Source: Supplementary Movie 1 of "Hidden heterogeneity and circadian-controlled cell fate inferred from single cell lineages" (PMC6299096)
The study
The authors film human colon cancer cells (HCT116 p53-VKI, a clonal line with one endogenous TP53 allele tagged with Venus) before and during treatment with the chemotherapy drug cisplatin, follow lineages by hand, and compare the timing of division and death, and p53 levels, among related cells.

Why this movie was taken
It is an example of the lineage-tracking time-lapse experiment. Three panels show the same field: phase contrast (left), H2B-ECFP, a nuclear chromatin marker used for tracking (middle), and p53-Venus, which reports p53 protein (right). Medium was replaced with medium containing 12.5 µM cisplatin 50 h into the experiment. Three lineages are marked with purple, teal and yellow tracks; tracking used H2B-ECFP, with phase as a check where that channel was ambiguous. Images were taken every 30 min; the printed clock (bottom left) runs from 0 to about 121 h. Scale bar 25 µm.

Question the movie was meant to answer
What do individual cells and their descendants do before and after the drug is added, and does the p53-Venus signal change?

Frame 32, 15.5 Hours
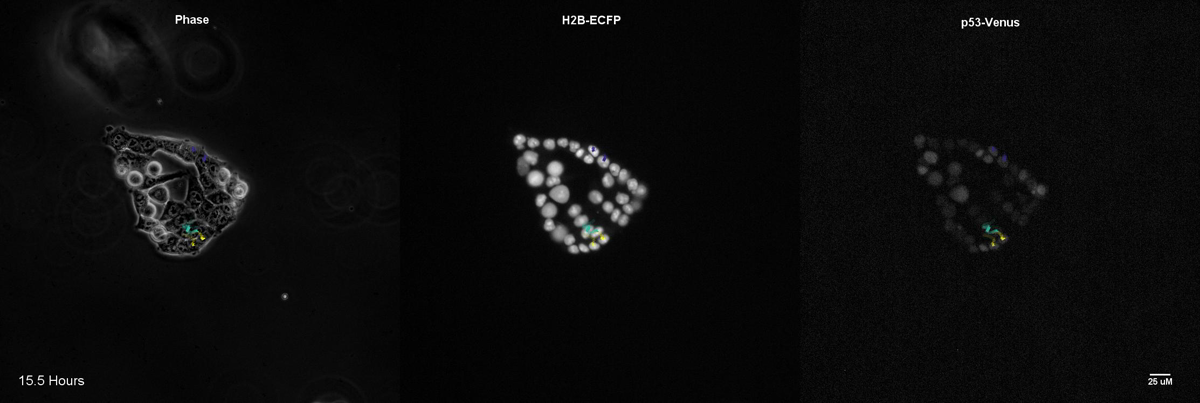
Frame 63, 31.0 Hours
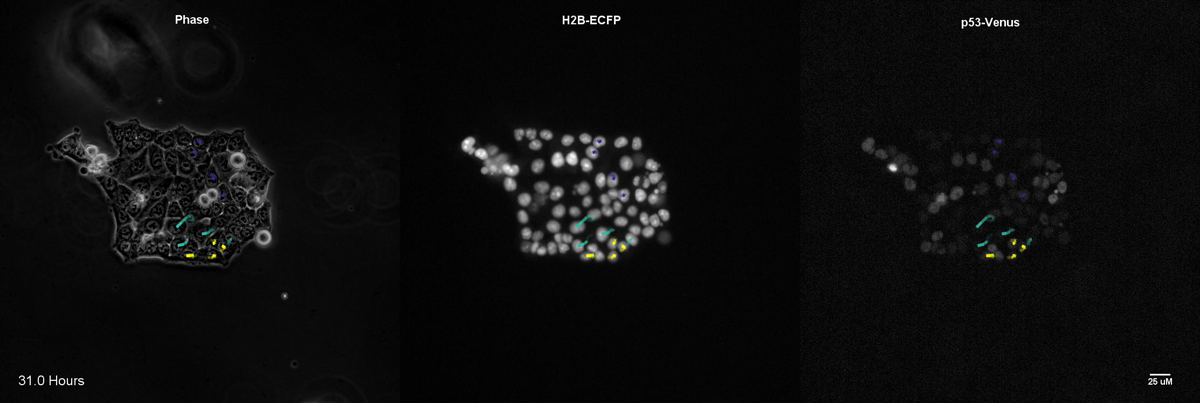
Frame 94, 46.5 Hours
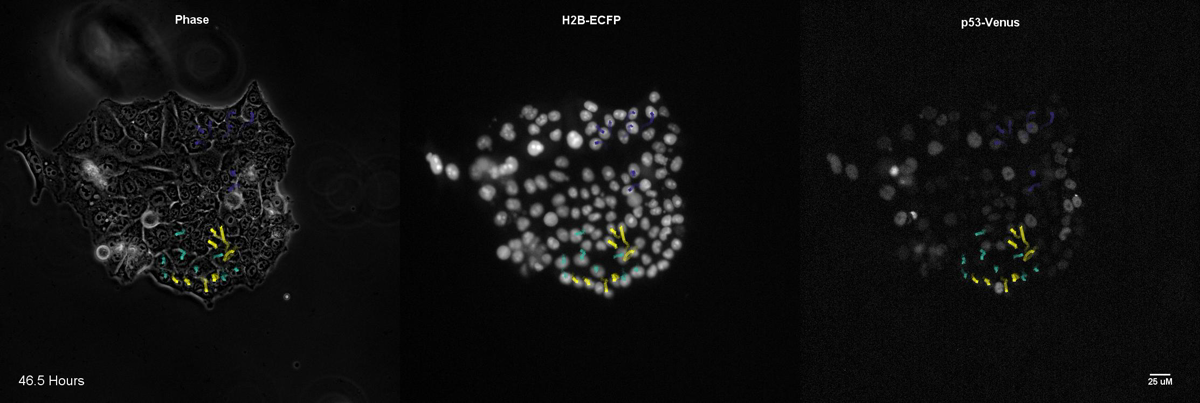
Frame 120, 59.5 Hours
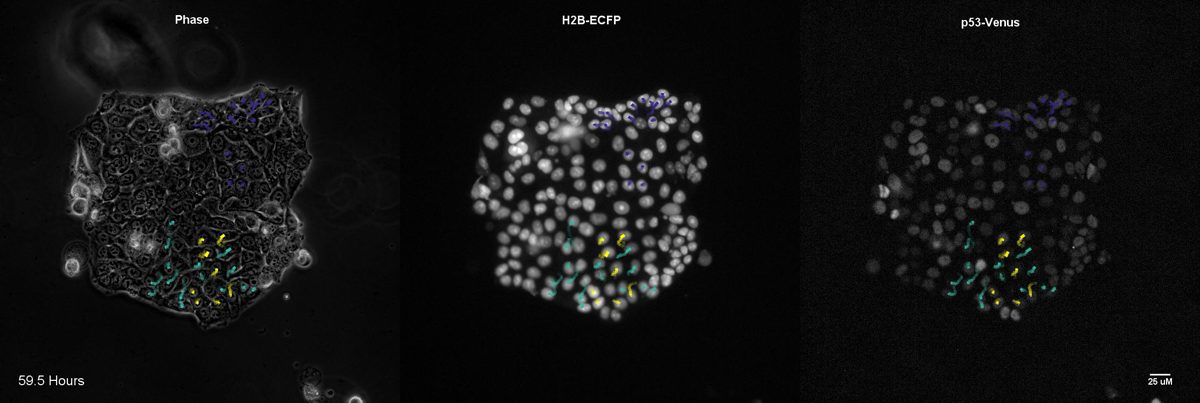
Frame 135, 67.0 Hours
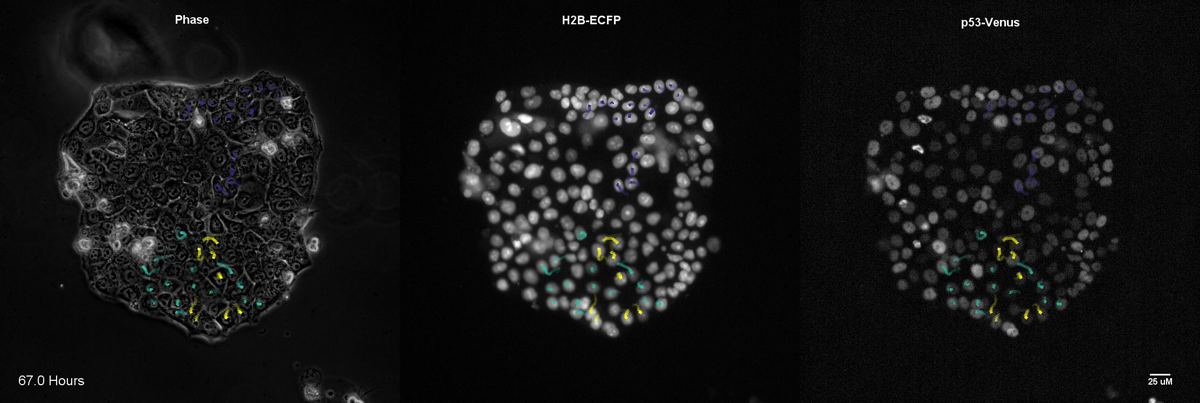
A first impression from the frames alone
The sheet tears open at roughly cell-cycle intervals, and the tearing lapses after cisplatin. Seen: a wide interior gap is open at about 17 h, another at 34.5 h and others at 51.5 h, each amid rounded cells and each resealed within hours. The intervals of about 17 h are close to the 14-17 h cycles of the tracked cells. At 15.5 h, just before the first large gap, several neighbouring nuclei are broad discs at once, which suggests local mitotic synchrony. No comparable gap is open at 67-69 h, when another would be due but most tracked cells are held up. Inference: clustered mitotic rounding in related neighbours raises tension and periodically ruptures the sheet, so drug arrest removes the ruptures.

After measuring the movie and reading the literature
Cancer-cell sheet opens holes when divisions cluster
In one growing island of colon cancer cells, holes opened and resealed four times in about 57 hours, around times when many cells were rounding up to divide; no clear hole followed from 59 to 79 hours, after cisplatin, but whether rounding opens the holes, or the drug ends them, was not tested.

The tests that would decide cause cannot be run on this movie: no mitotic block, no contractility inhibitor, no untreated colony of the same size, no medium change without drug. The one causal check available went against the finding: in 3 of 3 gaps, rounded cells before opening were no nearer the future hole than nuclei in general.

What is seen is real. In one colony the substrate is bared at 15.5-25 h, 34-38 h and about 49.5-57 h, in phase and H2B together. A smaller opening at about 3-6.5 h was missed by the first reader and is nearly missed by segmentation. Four openings give intervals of about 12.5, 18.5 and 15 h; autocorrelation shows no convincing period.

The openings accompany division. All 4 lie within episodes of raised rounding, and by eye 4 of 4 have a mitotic-looking rounded cell at the site in the first frames, without a blinded control. Nuclear number rises around the same times. But 2 of 6 rounding peaks started no new gap, clusters at 39.5-42 h opened no large hole, the peaks coincide with or follow onset in 4 of 4, and colony spreading slows about an hour before rounding. Part of the rounding may be recoil, or both may follow colony contraction. The ordinary mechanism is available: mitotic cells hold matrix less firmly and neighbours more (PMC10104879, opened). Against generality, MDCK holes reportedly form without division (cited in PMC13469578, opened).

The cisplatin claim is weakest. No comparable gap appears from 59 to 79 h, when rounded cells are near 1% at 65-70 h and nuclei rise 1.04-fold from 62 to 75 h. That is one missing event, in one colony. Treatment at 49 h, just before frame 98, coincides with an edge notch, a drop in colony area and the third set of gaps, though a cleft is already present at frame 97. Area per nucleus is unchanged, but size, thickening and debris remain. Tracked lineages still divide at 52-68 h, so arrest is incomplete.

The parts of the paper I read do not mention gaps. Its supplement reports slight synchrony from plating and media changes in a related experiment, and slowing after cisplatin, so waves and their fading are expected. Several supplementary lineage pages and the spreadsheet of division times stayed unopened. What is left as new is small: four multicellular holes accompanying waves of rounding in one HCT116 colony, with cause, period and drug effect unproven.

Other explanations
1. Medium exchange or drug mainly triggers gap 3 (about 35%). For: treatment at 49 h, just before frame 98, in Supplementary Data 2, 50 h in Methods, overlay from 49.5 h; colony area falls 45,429 to 43,492 px between frames 97 and 98 and an edge notch appears. Against: cleft beside a rounding cell already at frame 97; spreading slowed from about 45 h. If true, only two large gaps and one small one are untreated.

2. Colony-wide contraction or uneven stretch comes first, rounding partly recoil (about 35%). For: local test null in 3 of 3, growth dips 1 h before rounding, rounding peaks at or after onset in 4 of 4. Against: disc-like nuclei and later pairs suggest many rounded cells are mitotic; they were not tracked individually.

3. Lapse due to colony size, thickening or dead-cell cover, not drug (about 40%). Against simple density: area per nucleus 316, 305 and 313 px at 33.5, 49.5 and 66.5 h. Also tracked lineages still divide at about 52-68 h, so arrest is incomplete.

4. No cell-cycle period, spacing incidental (about 60%): three intervals, 12.5-18.5 h, against a mean intermitotic time of 16.1 h (Fig. 3 legend).

5. Imaging artefact: under 3%; gaps appear in two channels over consecutive frames.

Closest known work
Nearest opened: PMC10104879. Same: mitotic cells adhere less firmly to matrix and more to neighbours, a ready mechanism. Differs: adhesion-force measurements, no recurrent holes. It cites Monster 2021 (J Cell Biol) on mitotic rounding and epithelial integrity, which my search did not return and I did not open.
PMC13469578 (opened). Same: transient spontaneous holes in MDCK monolayers. Differs: driven by stretch and nematic defects; cites mitomycin-C experiments showing division is not necessary, which counts against a general division-driven claim.
Not opened, search abstracts only: PMC11744050 (alpha-catenin phosphorylation in mitosis resists apical rounding and barrier leak), PMC11525174 (monolayer rupture strength), PMC9106588 (focal adhesion loss at mitotic entry).
Left as new: only the description, in one HCT116 colony, of four multicellular holes accompanying waves of rounding.

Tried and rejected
Local enrichment of rounded cells before opening: tested, not found, 3 of 3 gaps. Fixed period: autocorrelation about 0.2, not established. Rounding as a leading signal for opening: best lag has rounding 0.5 h late. Rounding vs colony growth: holds before the drug, lost over 2-79 h (r=-0.22, p=0.50). First segmentation missed the 3-6.5 h gap and read flattened cytoplasm as holes; the finer version still under-detects it. Raw ring counts include debris, so long-lived detections were removed. Frame differencing was uninformative. Stage or illumination jump rejected. Endothelial-mitosis searches returned nothing closer.

